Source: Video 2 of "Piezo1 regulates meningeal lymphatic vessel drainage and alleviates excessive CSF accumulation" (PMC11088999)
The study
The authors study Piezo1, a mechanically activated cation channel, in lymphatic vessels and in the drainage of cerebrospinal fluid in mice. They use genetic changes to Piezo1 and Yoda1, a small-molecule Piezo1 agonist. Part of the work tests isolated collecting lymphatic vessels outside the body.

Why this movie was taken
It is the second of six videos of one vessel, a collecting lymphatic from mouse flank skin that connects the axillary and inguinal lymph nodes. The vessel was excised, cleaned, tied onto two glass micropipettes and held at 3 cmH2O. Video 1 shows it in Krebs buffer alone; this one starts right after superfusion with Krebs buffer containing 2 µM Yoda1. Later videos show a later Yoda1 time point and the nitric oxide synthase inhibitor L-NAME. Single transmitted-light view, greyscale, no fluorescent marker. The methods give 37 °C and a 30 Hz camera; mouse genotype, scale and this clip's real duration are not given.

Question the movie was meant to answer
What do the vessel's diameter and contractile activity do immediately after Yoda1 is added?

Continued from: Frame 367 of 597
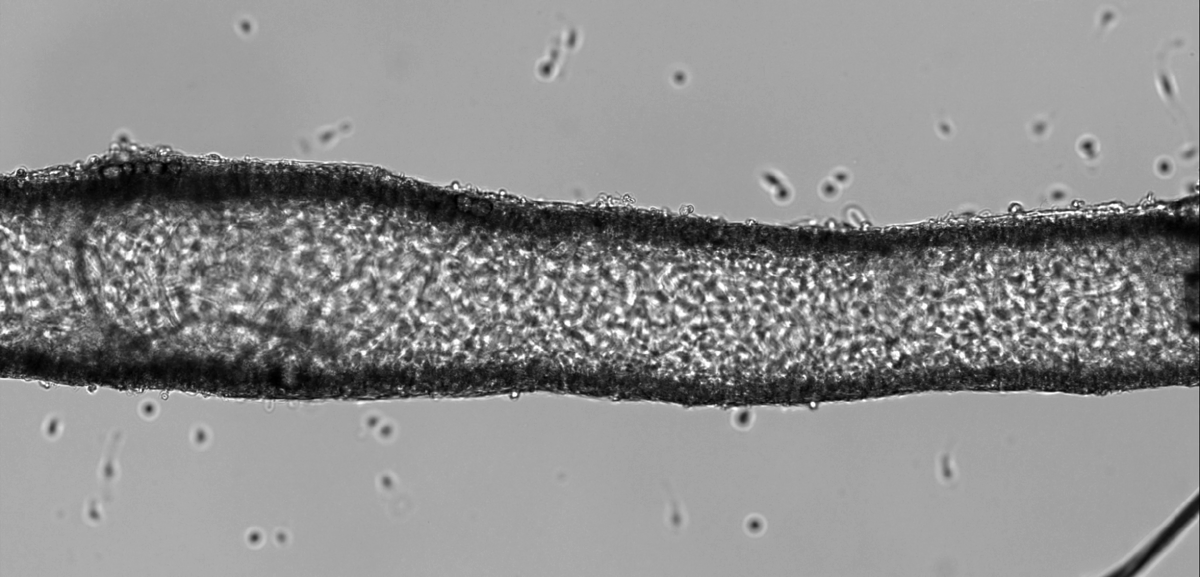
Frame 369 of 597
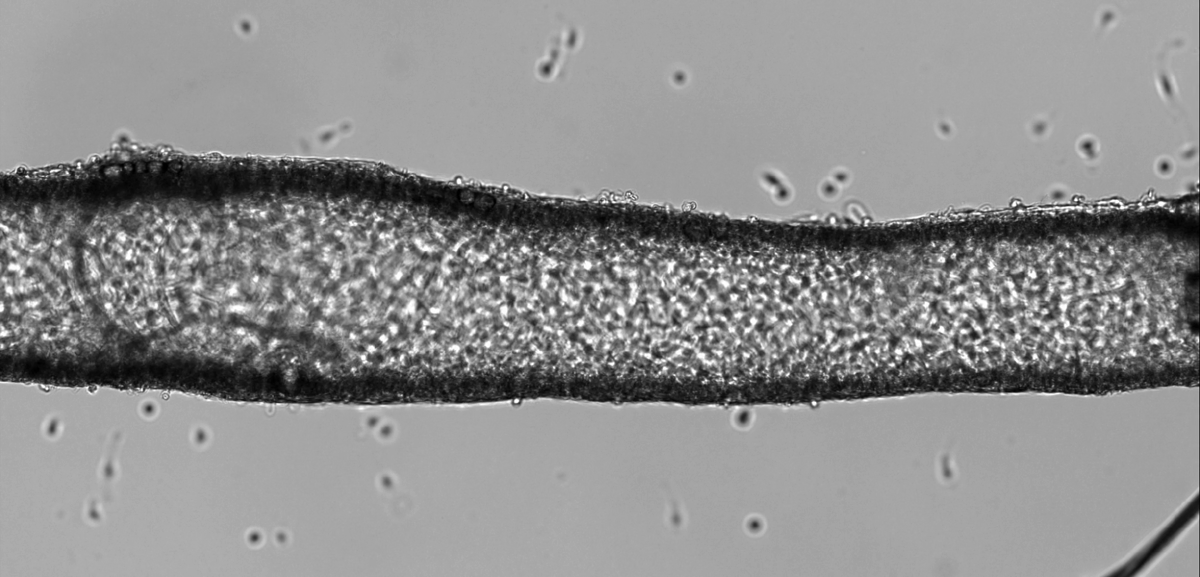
The lymphatic muscle now relaxes along the whole visible segment, as refilling reaches the valve sinus region a frame or so after it began in the far chamber. Between frames 367 and 369 both sinus walls move outward, adding roughly four percent to the diameter. The far chamber keeps widening, still mainly through one wall. The bend flattens because the sinus walls come out while the wall opposite the waist slides slightly inward, toward the lumen. That inward slide during refilling supports the earlier view that the bend is passive and that the tied tube shifts sideways there.

This order agrees with muscle cells at the far end repolarising and clearing calcium first, although regional stiffness could also stagger the refill. The held pressure distends the wall as cross-bridges detach, in the same fast phase as earlier beats, so the long preceding diastole has not obviously altered relaxation. Re-expansion is unfinished, so resting diameter in Yoda1 cannot yet be judged for this cycle.

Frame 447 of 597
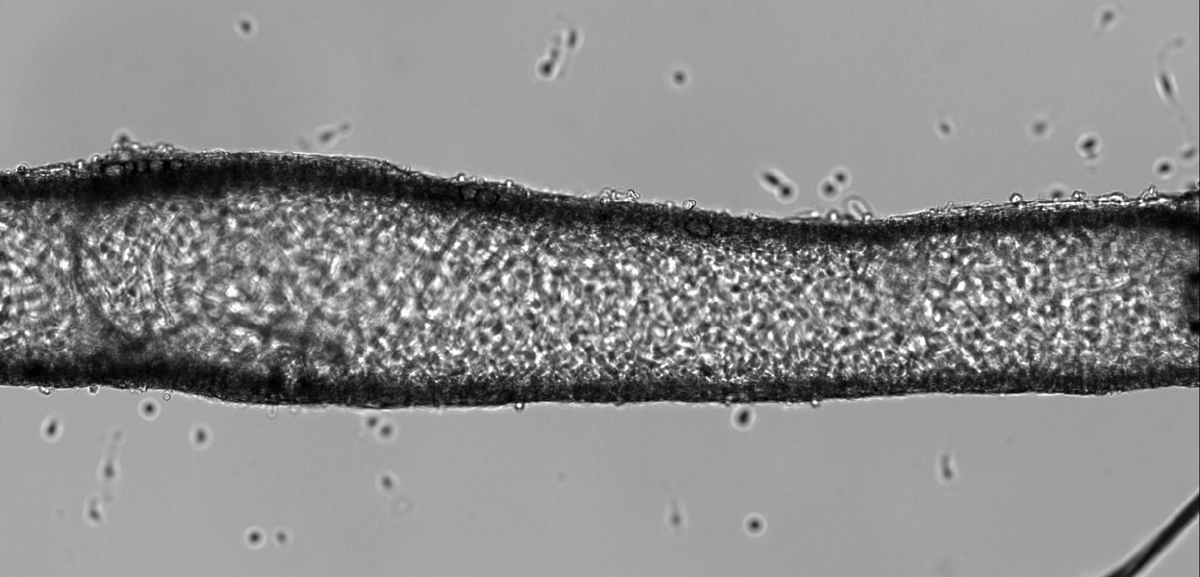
The lymphatic muscle finishes relaxing and then rests in another long diastole. By frame 382 both walls have moved out by the last couple of percent and the wavy bend has gone, completing the refill that frame 369 caught midway. From there to frame 447 the vessel stays relaxed, with no beat, and the probable valve lines also look unchanged. Nearly 90 frames have passed since the last beat began, fitting long, uneven intervals.

Pacing is sparse, and the wall adds only a very slow outward creep. The far chamber and waist gain about half a percent during this rest, and the far chamber has gained about 1.5 percent since the first refill. Tone may therefore still be falling slightly, though slow stretch of the wall under held pressure would look the same. Most of the extra width over Krebs was already present at the start, so the muscle probably has little tone left to lose at 3 cmH2O; the passive diameter in calcium-free buffer would test that. Nitric oxide damping the pacemaker remains plausible, but silence alone cannot show it.

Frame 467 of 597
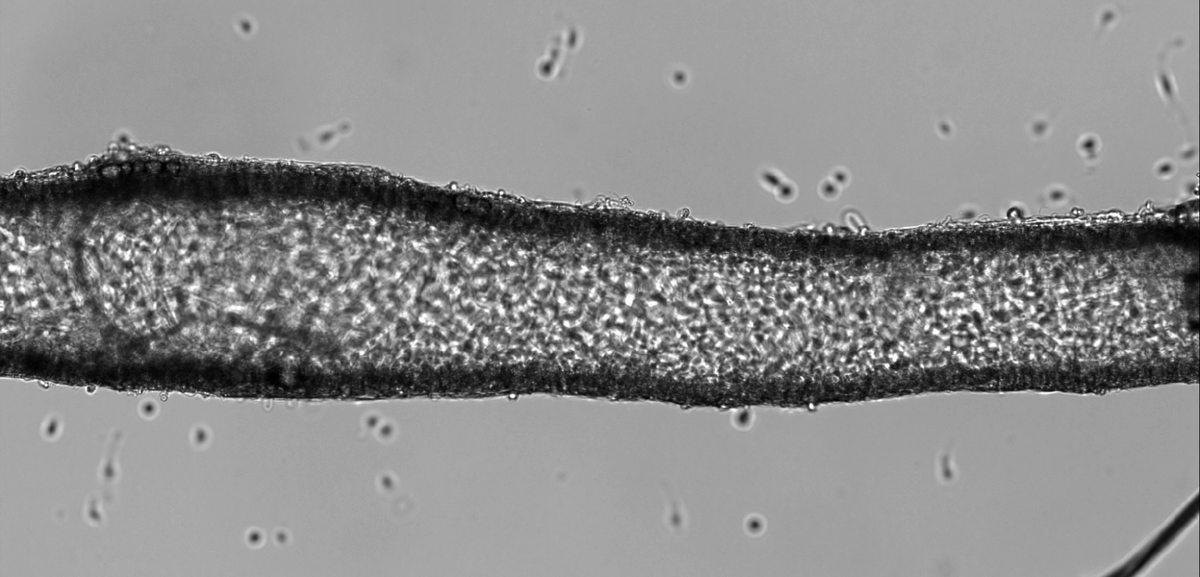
The lymphatic muscle ends its long diastole with another twitch. The walls hold their resting width to frame 460, both chambers are already narrowing at 464, and by 467 the far chamber has lost about a tenth of its diameter and the valve sinus region somewhat over half as much. Unlike every earlier complete beat, the far chamber does not lead here: the two ends shorten almost together, with the sinus region ahead by about half a frame. The trigger for this beat may have arisen nearer the valve, or at more than one place. The pacemaker site is therefore probably not fixed at the far end.

This beat follows the last by about 104 frames, so pacing stays uneven rather than steadily slowing. The size is little changed, which suggests that calcium entry per action potential and cross-bridge force are preserved in Yoda1, whatever is spacing the beats.

The wall opposite the waist bows slightly outward as the waist's other wall moves inward. The tied tube probably shifts sideways there, making one-wall movement a poor sign of uneven muscle force.

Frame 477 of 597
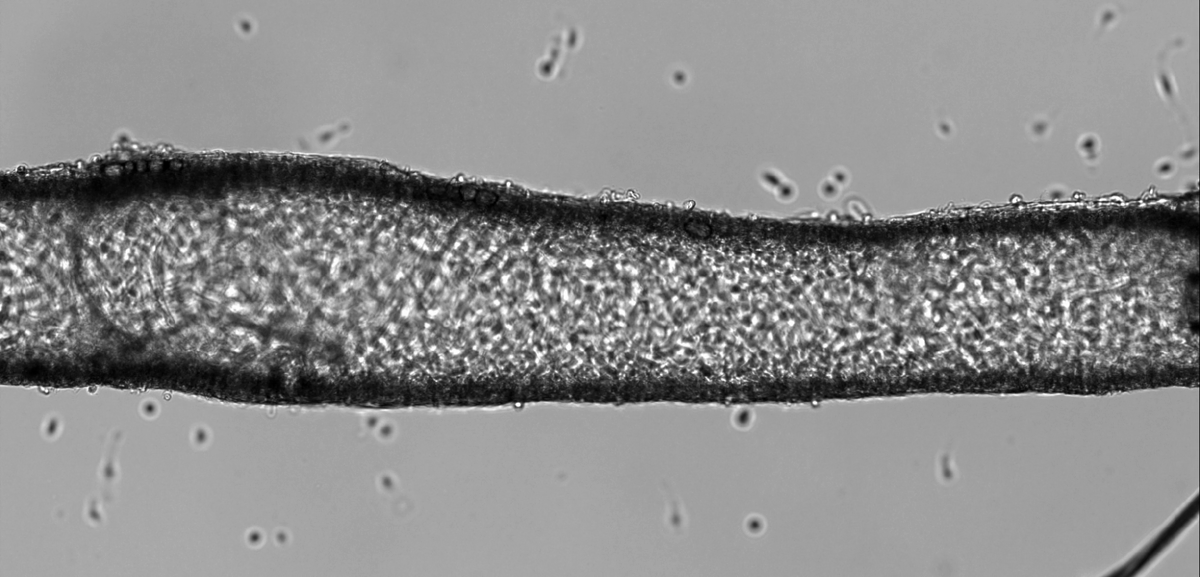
The lymphatic muscle ends its twitch and the held pressure refills the segment. Shortening is at its peak near frame 468, both chambers begin to widen by about 470, and most of the outward movement is over by 474, with little change to 477. The far chamber regains about a tenth of its diameter and the valve sinus region somewhat over half as much, so calcium removal and cross-bridge detachment still proceed quickly. The twitch again takes roughly 13 frames.

In this beat the far chamber does not relax first. The sinus region is half refilled slightly earlier, which differs from the order after frame 363. Because the far end also failed to lead the shortening, the order of relaxation changes with the order of excitation. That favours timing set by electrical spread over a fixed difference in wall stiffness. As the vessel refills, the wall opposite the waist moves slightly inward while the other waist wall moves out, supporting a passive sideways shift of the tied tube.

Beat size and duration therefore remain steady despite uneven pacing, though the refill may have a last percent or two to go.

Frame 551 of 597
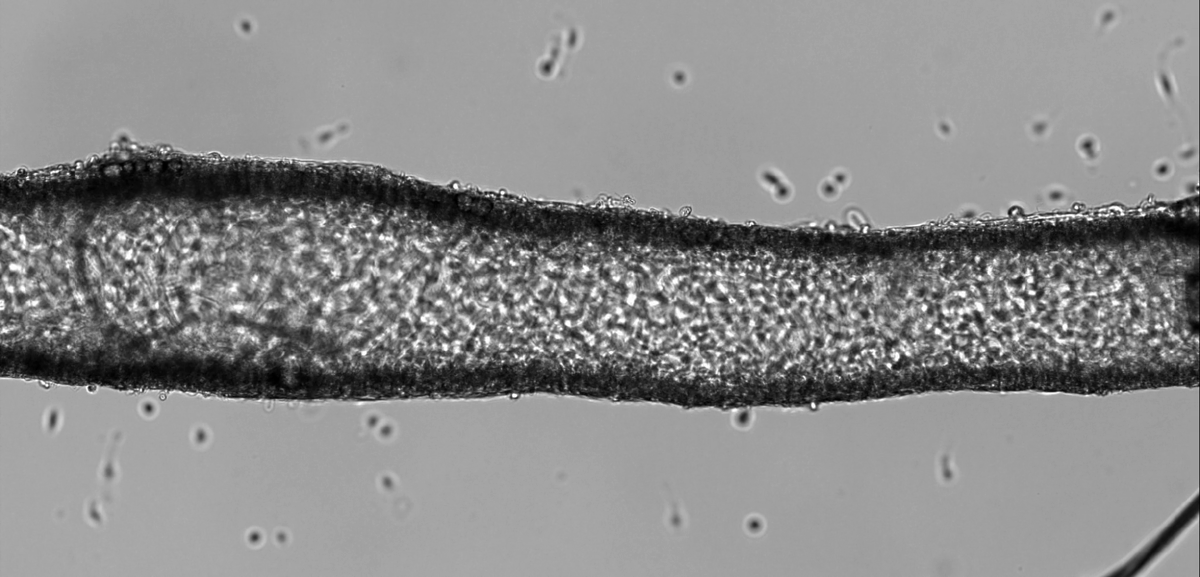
The lymphatic muscle leaves its long pauses and fires three beats in quick succession. The vessel finishes refilling after frame 477 and rests only briefly before a beat begins near frame 490. It is contracted at about 495 and relaxed again by 514. Further beats begin near 519 and 544, with full refilling by 539 and the vessel contracted again at 551. Each narrows the far chamber by about a tenth, with the wall opposite the waist bending as before, and the far chamber again leads by about a frame.

Counting from the beat near 462, the intervals are about 28, 29 and 25 frames, after 140 and 105 before it. The pacemaker has thus returned to a nearly regular cycle, close to the opening run but still about twice the length of the cycle in Krebs. It may be recovering from a transient inhibition, or alternating between bursts and pauses. Muscle Piezo1 depolarising the cells is less likely: Piezo1 message is strong in mouse lymphatic endothelium but very weak in the muscle [PMC12632312]. Full refilling between beats shows that calcium handling recovers within one short cycle, and the relaxed width does not shrink as the rate rises.

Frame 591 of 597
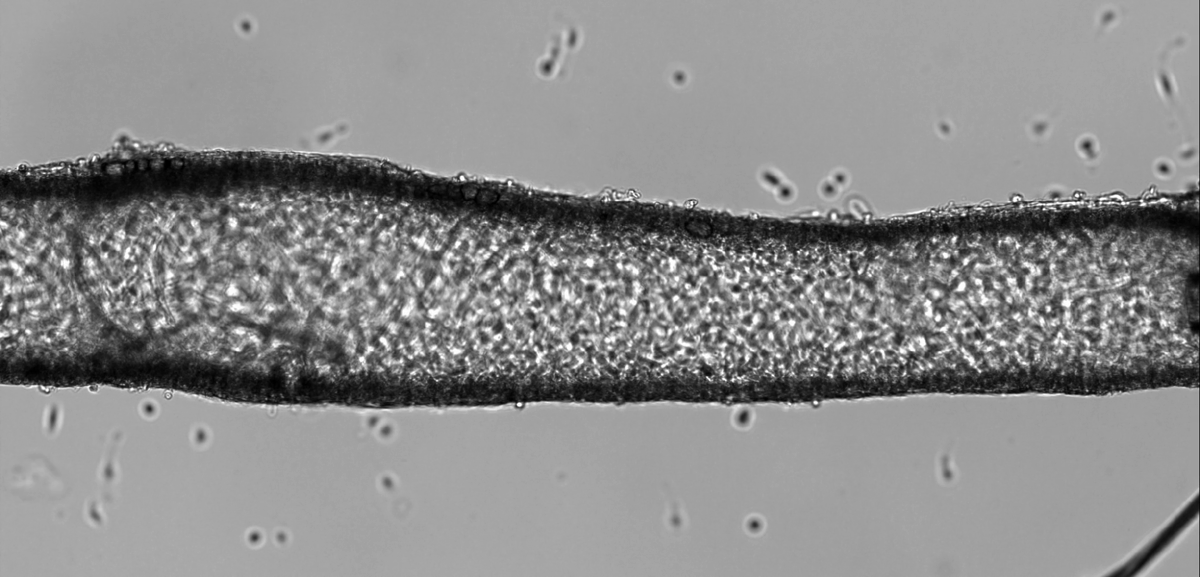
The lymphatic muscle completes one beat of this run, rests briefly and fires another. The vessel is nearly refilled by frame 558 and relaxed at 564. The far chamber has begun to narrow at 571 while the valve sinus region is still at rest, the segment is contracted with its wall bend back at 578, and refilling is nearly complete by 584. By 591 the walls are at their diastolic width.

This beat starts about 27 frames after the last, matching the 28, 29 and 25 before it. The pacemaker has therefore settled into a fairly regular cycle like the opening run, which makes the long silences look like pauses between runs. Fluctuating store calcium release and ANO1 current could produce this, and a partly fading nitric oxide effect would also fit. The relaxed far chamber is now about 2 percent wider than after the first refill, and the twitches are slightly shallower, about 10 percent against 11. Immediately after Yoda1, then, pacing is slow and interrupted, twitches still refill fully, and the vessel, already wider than in Krebs, dilates only slightly further.

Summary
Lymphatic muscle paces and pumps this collecting vessel: in such muscle, action potentials open L-type calcium channels and drive each twitch, then the held pressure refills the relaxed tube. The clip opens late in one contraction and holds twelve more, beginning near frames 18, 38, 60, 85, 170, 219, 358, 462, 490, 519, 544 and 571. An opening run at 20 to 25 frames per beat gives way to long rests (intervals of about 85, 50, 140 and 105 frames), then to a second run at 25 to 29 frames. Each beat narrows the far chamber by 10 to 11 percent and the probable valve sinus region by about 6 percent, lasts roughly 13 to 15 frames and refills fully. Resting width creeps up by about 2 percent in the far chamber and less than 1 percent in the sinus region, and the last beats are slightly shallower. Pacing therefore varies widely while the twitch stays nearly uniform.

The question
Immediately after Yoda1, the vessel beats far less often and is wider than in Krebs alone. The Krebs-only clip shows 45 beats in nearly the same number of frames, one every 13 or so, against 13 here. If that clip's stated length of about 2 minutes applies to both, this is a fall from about 22 to about 6 beats per minute. The relaxed far chamber is 7 to 9 percent wider than in Krebs and the sinus region about 3 percent. Longer filling time may contribute, but the contracted far chamber is also about 6 percent wider, so some tone has probably been lost. Most of this is present from the first frames, and the steady-state Yoda1 clip looks much the same (13 beats, similar width). Twitches are not abolished: fractional narrowing is about the same or slightly larger in the far chamber, and smaller near the valve (6 against 9 percent). The movie alone cannot show the cause. In the later clips with L-NAME the vessel beats 47 to 48 times and is narrow again, and adding Yoda1 then neither slows nor widens it. That supports endothelial nitric oxide, in one vessel without a time control.

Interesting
First, the pacemaker is interrupted while each twitch is preserved. In mouse lymphatic muscle the rate is set by slow depolarisation that depends on IP3R1 and ANO1 [PMC10473772], and Piezo1 message is strong in the endothelium but very weak in the muscle [PMC12632312]. Nitric oxide from the endothelium damping that drive is a good candidate. I am confident of the pauses, less so of the mechanism. Membrane potential recordings with endothelial Piezo1 deletion would test it.

Second, the far chamber leads the sinus region by 2 to 3 frames in the opening run and by about 1 later, but in the beat near frame 462 the two are nearly together with the sinus region slightly ahead, in relaxation too. In Krebs the far chamber leads by about 4 frames. The pacemaker site may shift, or excitation may spread faster, when firing is sparse. Confidence is moderate, because wall movement is an indirect sign; muscle calcium imaging along the vessel would show the origin.

Third, narrowing is uneven along the tube. The stretch next to the valve leaflets hardly narrows and bulges by less than one percent as each beat begins, probably because fluid pushed from the contracting chambers distends it. Muscle may be sparser there, or the wall stiffer. I am confident of the difference, less so of its cause. Smooth muscle actin staining and passive pressure-diameter curves at both sites would separate these.

